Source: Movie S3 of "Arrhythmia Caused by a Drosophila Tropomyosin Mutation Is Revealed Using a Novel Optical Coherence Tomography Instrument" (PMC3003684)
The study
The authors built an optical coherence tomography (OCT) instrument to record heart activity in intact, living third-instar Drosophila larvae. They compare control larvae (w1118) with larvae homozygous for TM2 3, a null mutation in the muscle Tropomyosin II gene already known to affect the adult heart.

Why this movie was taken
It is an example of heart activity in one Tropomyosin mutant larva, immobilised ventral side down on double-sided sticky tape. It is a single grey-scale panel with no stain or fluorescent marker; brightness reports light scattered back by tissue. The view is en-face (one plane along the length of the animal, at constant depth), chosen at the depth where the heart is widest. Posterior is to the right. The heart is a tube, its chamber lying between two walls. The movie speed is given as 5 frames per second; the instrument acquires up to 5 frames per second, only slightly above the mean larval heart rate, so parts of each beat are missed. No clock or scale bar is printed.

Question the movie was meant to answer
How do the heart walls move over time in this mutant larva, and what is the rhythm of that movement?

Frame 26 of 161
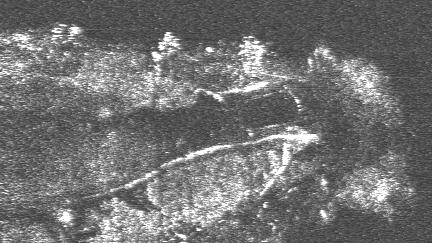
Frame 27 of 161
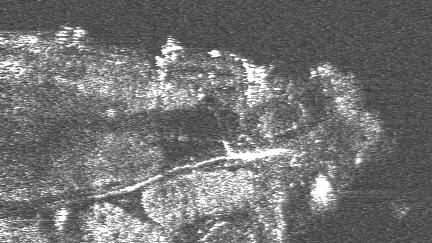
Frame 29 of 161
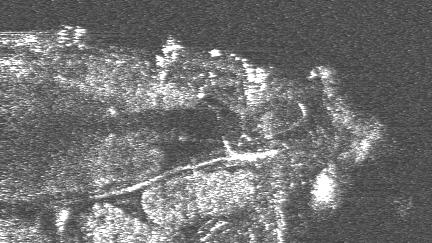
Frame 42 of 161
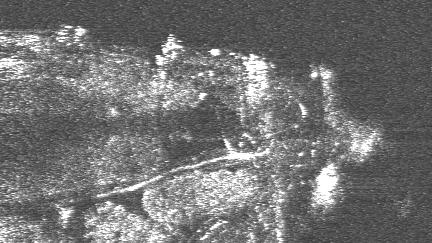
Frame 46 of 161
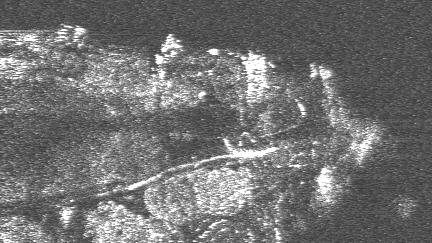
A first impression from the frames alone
Long open arrest begins within about one sampling interval of a local tail contraction. Seen: squeezes recur every 2-3 frames up to frame 25. The tail draws in between frames 26 and 27, and no squeeze is resolved until frame 125, about 20 s at the stated 5 frames per second. Once both walls are back in view they stand apart, so the arrest is in the relaxed state, at least from about frame 54. Inference: stretch, a pressure pulse, neural or hormonal output, or a shared command with the body-wall muscles may switch off the pacemaker. The arrest far outlasts the fast tail movement. This is one pairing, and the chamber is partly out of plane in frames 27-53.

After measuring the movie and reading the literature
Apparent tail-triggered heart arrest is a file-order artefact
The heart of this one mutant fly larva does stay open without a full squeeze for about 20 seconds, but its apparent start at a sudden tail contraction is very probably the seam where the end of the recording was joined to its beginning, so the film does not show what stopped the heart.

What could not be tested comes first: the raw stack and file header were not available, and only one pause in one larva is on film.

The quiet stretch is real. Squeezes recur every two to three frames to frame 25, no full squeeze is resolved from 27 to 124, and full squeezes return at 125, 130 and 134, then about every second frame. Where both walls are in view they stand apart. A test for single-frame events finds the isolated beats at 125 and 130 easily (z about 29) and nothing of that size before them. It does flag small events at 27-29, 42, 105-106, 120 and 124 in the chamber or mid heart, and an activity measure in the anterior heart just overlaps the weakest late beating. So this is 19.6 s without a full squeeze, not proof of complete silence; the longest stretch with no flagged event is 12.4 s.

What fails is the onset. Between 26 and 27 the whole picture changes, with no torn scan and no movement afterwards. It is the only total break in the film. Of 160 frames, only frame 1 finds its best match far away, and that match is frame 160. Beats at 156, 158 and 160 run on to 2. Frame 161 is an exact copy of 114, which is why I leave it out; with it, the ends do not join (0.622). Movie S2 has the same construction, with one violent jump at 58/59 and ends that match each other. Movie S1 does not. So 2 of 3 movies appear rotated. A ring buffer is a guess at the mechanism, and a perfect return to resting posture remains a weak alternative.

In the likely true order, the film opens with the tail already drawn in and the heart already stopped; tail release and restart follow. What came before is not recorded. Full beats return about 9 s after most of the posture has recovered, which does not fit simple release of stretch. In S2, the only other film with a body contraction, beating continues to about frame 57.

The surrounding biology is known. The source paper offers S3 as its example of mutant pausing, reports pauses up to 30 s and links pausing to body movement. PMC2932686 showed 2-3.5 s diastolic arrests during body contraction. Whether this pause was movement-linked or spontaneous cannot be told. The practical result is a caution: do not time events across the seams in S2 and S3.

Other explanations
1. Genuine fast tail contraction that starts the arrest. For: diastolic pauses with body contraction are known (PMC2932686). Against: frame 1 continues frame 160, duplicate frame 161, same structure in S2, heart not stopped by the contraction in S2. About 3%.
2. A cut or unrelated gap at 26/27 with order otherwise as shown. For: explains the break. Against: does not explain the end-to-start match in 2 movies. About 2%; it also removes the timing claim.
These two and the rotation are alternatives for frame order. Separately, for the quiet stretch:
3. Regular beating hidden by tilt. For: chamber partly out of plane in 27-58; the anterior range slightly overlaps the weakest late beating (6.5 vs 6.0). Against: the outlier test shows no event near the size of beats 125 and 130, and walls are visible and still afterwards. About 4% for regular beating; weak isolated twitches cannot be excluded.
4. Beating aliased exactly to the frame rate: would need 98 frames always caught in diastole. About 1%.
For the cause of the pause:
5. Spontaneous mutant arrhythmia, about 40%. The line beside the heart moves from y about 165 to 156 by about frame 80, yet full beats return only at 125, about 9 s later, which speaks against simple release of stretch.

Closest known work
PMC2932686 (opened, passages) is nearest: tape-mounted third-instar larvae show 2-3.5 s pauses (n = 10) during abdominal contraction waves; action potentials stop with body-muscle contraction and arrest in diastole; Painless TRPA is needed. Same: diastolic arrest linked to body contraction. Differs: not TM2 3 and far shorter in intact larvae (30-60 s pauses occur under osmotic shock). PMC3003684 (source, opened): movement-linked pausing, and pauses up to 30 s in TM2 3. PMC7189670 (opened, passages): recording methods; no passage found on this coupling. PMC7324573 (search result only): optogenetic arrest. Left as new biology: nothing established. Left as new fact: the frame-order fault in S2 and S3, not mentioned in the passages read.

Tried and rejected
Looked for a mid-frame tear or residual motion at 26->27 (none). Hidden beats in 27-124: no beat-sized event, but small excesses at 27-29, 42, 105-106, 120 and 124. The same pairing in S2: heart still beats during contraction. Wrap in S1: none. Repeated frames: the only exact copy found in S3 is 161 = 114; the top-ranked pairs in S1 and S2 are not copies. The tail-tip threshold trace was noisy and not used for timing.

